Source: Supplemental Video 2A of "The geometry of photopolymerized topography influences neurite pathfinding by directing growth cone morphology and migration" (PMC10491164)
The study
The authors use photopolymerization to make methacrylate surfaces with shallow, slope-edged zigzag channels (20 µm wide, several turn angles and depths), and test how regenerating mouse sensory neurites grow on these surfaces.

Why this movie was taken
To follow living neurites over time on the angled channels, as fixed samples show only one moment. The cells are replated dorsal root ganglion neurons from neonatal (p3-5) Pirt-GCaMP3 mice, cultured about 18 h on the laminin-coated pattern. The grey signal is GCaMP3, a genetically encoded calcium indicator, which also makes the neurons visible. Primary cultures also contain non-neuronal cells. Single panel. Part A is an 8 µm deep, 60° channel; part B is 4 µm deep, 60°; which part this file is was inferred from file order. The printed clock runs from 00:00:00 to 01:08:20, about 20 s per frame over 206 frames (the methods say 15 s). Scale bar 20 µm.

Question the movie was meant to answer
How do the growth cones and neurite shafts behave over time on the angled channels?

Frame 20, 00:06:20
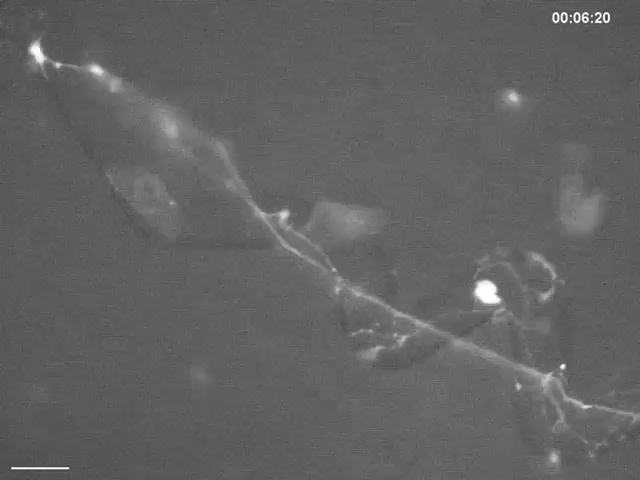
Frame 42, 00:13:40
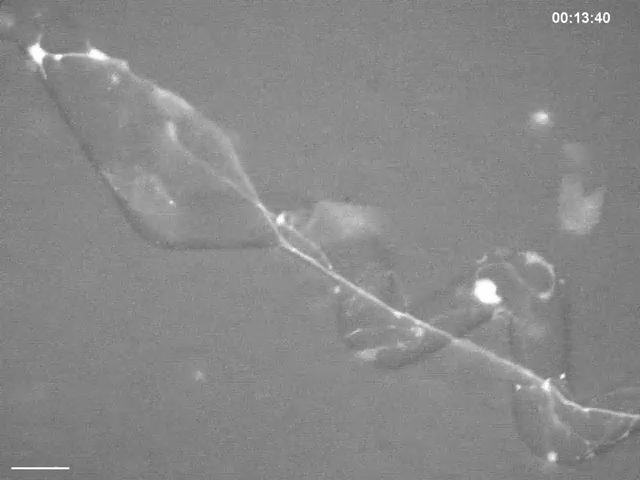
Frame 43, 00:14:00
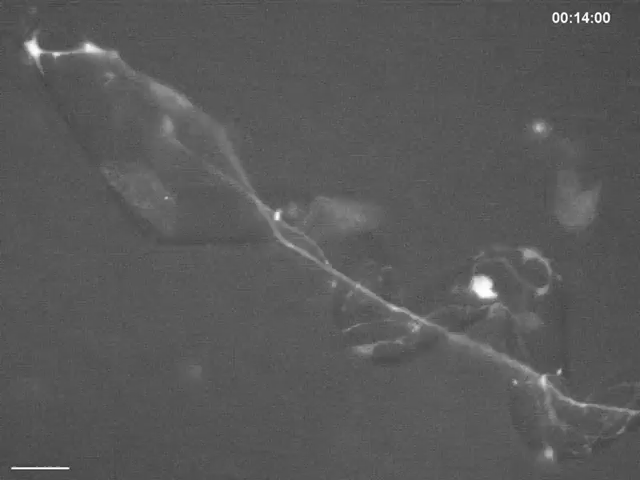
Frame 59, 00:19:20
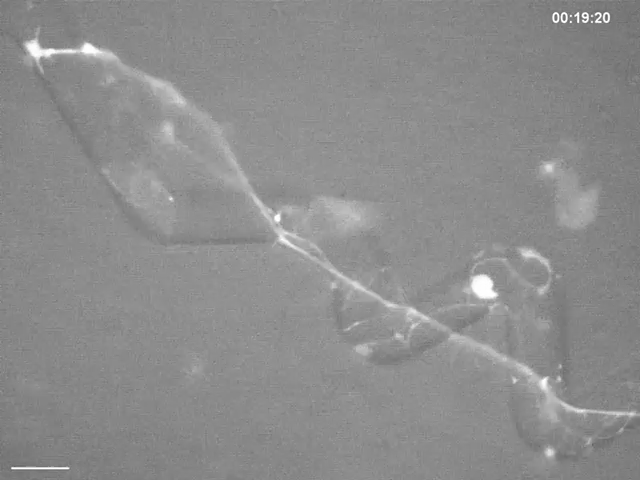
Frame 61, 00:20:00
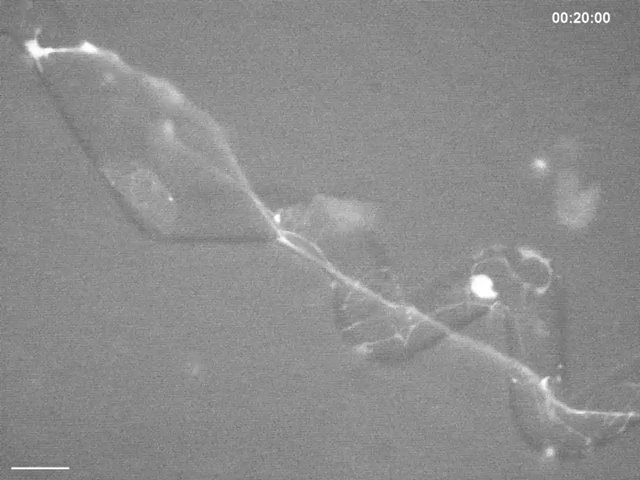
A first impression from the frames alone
A growth cone-like swelling seems to be carried on a neighbouring neurite, then splits off and stays stranded on the channel floor. Seen: up to frame 20 there is one bright swelling where the inner strand meets the outer neurite. By frames 24-30 it is two: a long thickening on the outer neurite and a separate blunt bulb ending the inner strand. The bulb then stays within a few micrometres for an hour. It changes from round to triangular, and by the last frame to an upright crescent, but does not extend. The outer neurite later comes back close without full rejoining. Known: growth cones often use other axons as a substrate. Inference: the inner tip was following its neighbour and not the channel. When the neighbour's shaft moved, the tip lost its guide and stalled. If so, shaft movement can decide the fate of another neurite's growth cone, which the notes treat only as bundle splitting.

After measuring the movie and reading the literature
A nerve fibre springs away from another's tip
In one filmed case, a nerve fibre jumps several micrometres sideways in 20 seconds, away from the blunt end of a process touching it, and that end later shrinks back and does not grow for the rest of the hour.

The causal idea, that losing a neighbour stopped this neurite's tip, could not be tested here: it needs labels, depth and many partings, and this is one event. What can be said is what moved.

For the first six minutes a single swelling lies where a thin inner process meets the outer shaft. The profile through it has one peak to frame 20 and two from frame 21. In that 20-second step the shaft's outer edge moves 5.7 µm, the largest of 205 steps; the next is 2.1 µm, the usual 0.36 µm. The movement is greatest beside the swelling (6.8 µm) and smaller at most far positions, though the fall-off is not smooth. The shaft bends inward at the swelling before and bows outward after. The main stage and focus steps fall at other frames.

The bulb left behind did not jump. It drifted on outward, to 4.2 µm from its start by frames 25-28, then pulled back to 1.0 µm by frames 45-50 and near zero by 81-110, with no net advance afterwards. Signal between bulb and shaft stayed at 0.36-0.68 of the bulb until frame 34 and was low only from about frame 47. So the shaft jumped at once, but the contact may have stretched or lingered.

I read this as an attachment under tension giving way, at about even odds. Against it are the lost focus at the moment of parting, the bulb's continued outward drift in place of an immediate recoil, and the bridging signal. Simple overlap of two objects is the main rival, at one in four.

The first reader's observation holds. The interpretation holds in part: the swelling was carried sideways, but advanced only about 1.5 µm along its neighbour in frames 1-20. That it lay on the floor, was a growth cone, or belonged to a different neuron is not shown.

The sudden jump is in 0 of 3 other movies. One of the three has a slow parting of 6-7 µm from a body that was never carried; the other two were checked only by eye.

The source paper says shafts drift, reorient and bear tension, citing this video; I found no account of this parting. Competition between tension and adhesion, and side protrusions that attach to nearby axons and pull, are already described. What is left is one followed example on a shaped surface.

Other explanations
1. Overlap without attachment (about 25%): tip and shaft thickening lay one above the other and only the shaft moved. For: wide-field, defocused, no immediate inward recoil. Against: inward bend before, step concentrated beside the swelling, bulb moving outward and then back.
2. First reader's reading, a growth cone following its neighbour that stalls because its guide left (about 10%). For: contact, no later growth. Against: little advance before parting; cause untested; n=1.
3. Slow peeling or stretching of the attachment over frames 20-47 rather than one break (about 10%). For: bridging signal, slow widening. Against: the single 5.7 µm step.
4. Focus or stage artefact (about 3%): the main registration steps are at 14/15, 24/25 and 42/43, and two objects persist in sharp frames.
5. Inner neurite continues past the bulb unseen (about 2%): averages of seven later windows show no strand, but a faint out-of-focus one cannot be excluded.
Compatible with any of these: the inner process may be a side branch of the same bundle, since both merge at lower right. Light damage or decline as the reason for no growth is not excluded.

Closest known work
Nearest: PMC5478281 (opened, passages), Smit et al., eLife 2017. Same: axons part or join by competition between tension and adhesion; thin side protrusions attach to nearby axons and pull on them; it cites a fast shift of a branch point when force balance breaks. Different: olfactory explants, planar substrate, shaft-shaft zippers. Left as new: one example in replated sensory neurons on a shaped channel, with the freed end followed for about an hour.
PMC10491164 and PMC10993768 (opened, passages): source paper; shaft reorientation and tension, no such parting found.
PMC4624864 (opened, passages): growth cone traction on substrate in postnatal rat DRG neurons; no axon-axon release in the passages.
PMC2346466 (not opened, search extract only): sensory axons stall in neuroglian mutants; a genetic loss of adhesion, not a mechanical parting.

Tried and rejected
Whole-frame phase correlation for tracking, because the moving bundle biases it; wall and floor patches were used. Whole-shaft drift as the sole cause of the jump. Stage jump. Strand beyond the bulb, looked for and not seen. Depth from sharpness, inconclusive. An instantaneous clean break, not supported by the bridging signal. The trough values at frames 19-20 in a check were not used, because the outer peak there sits at the edge of the search window. Six literature searches gave no closer case than PMC5478281.

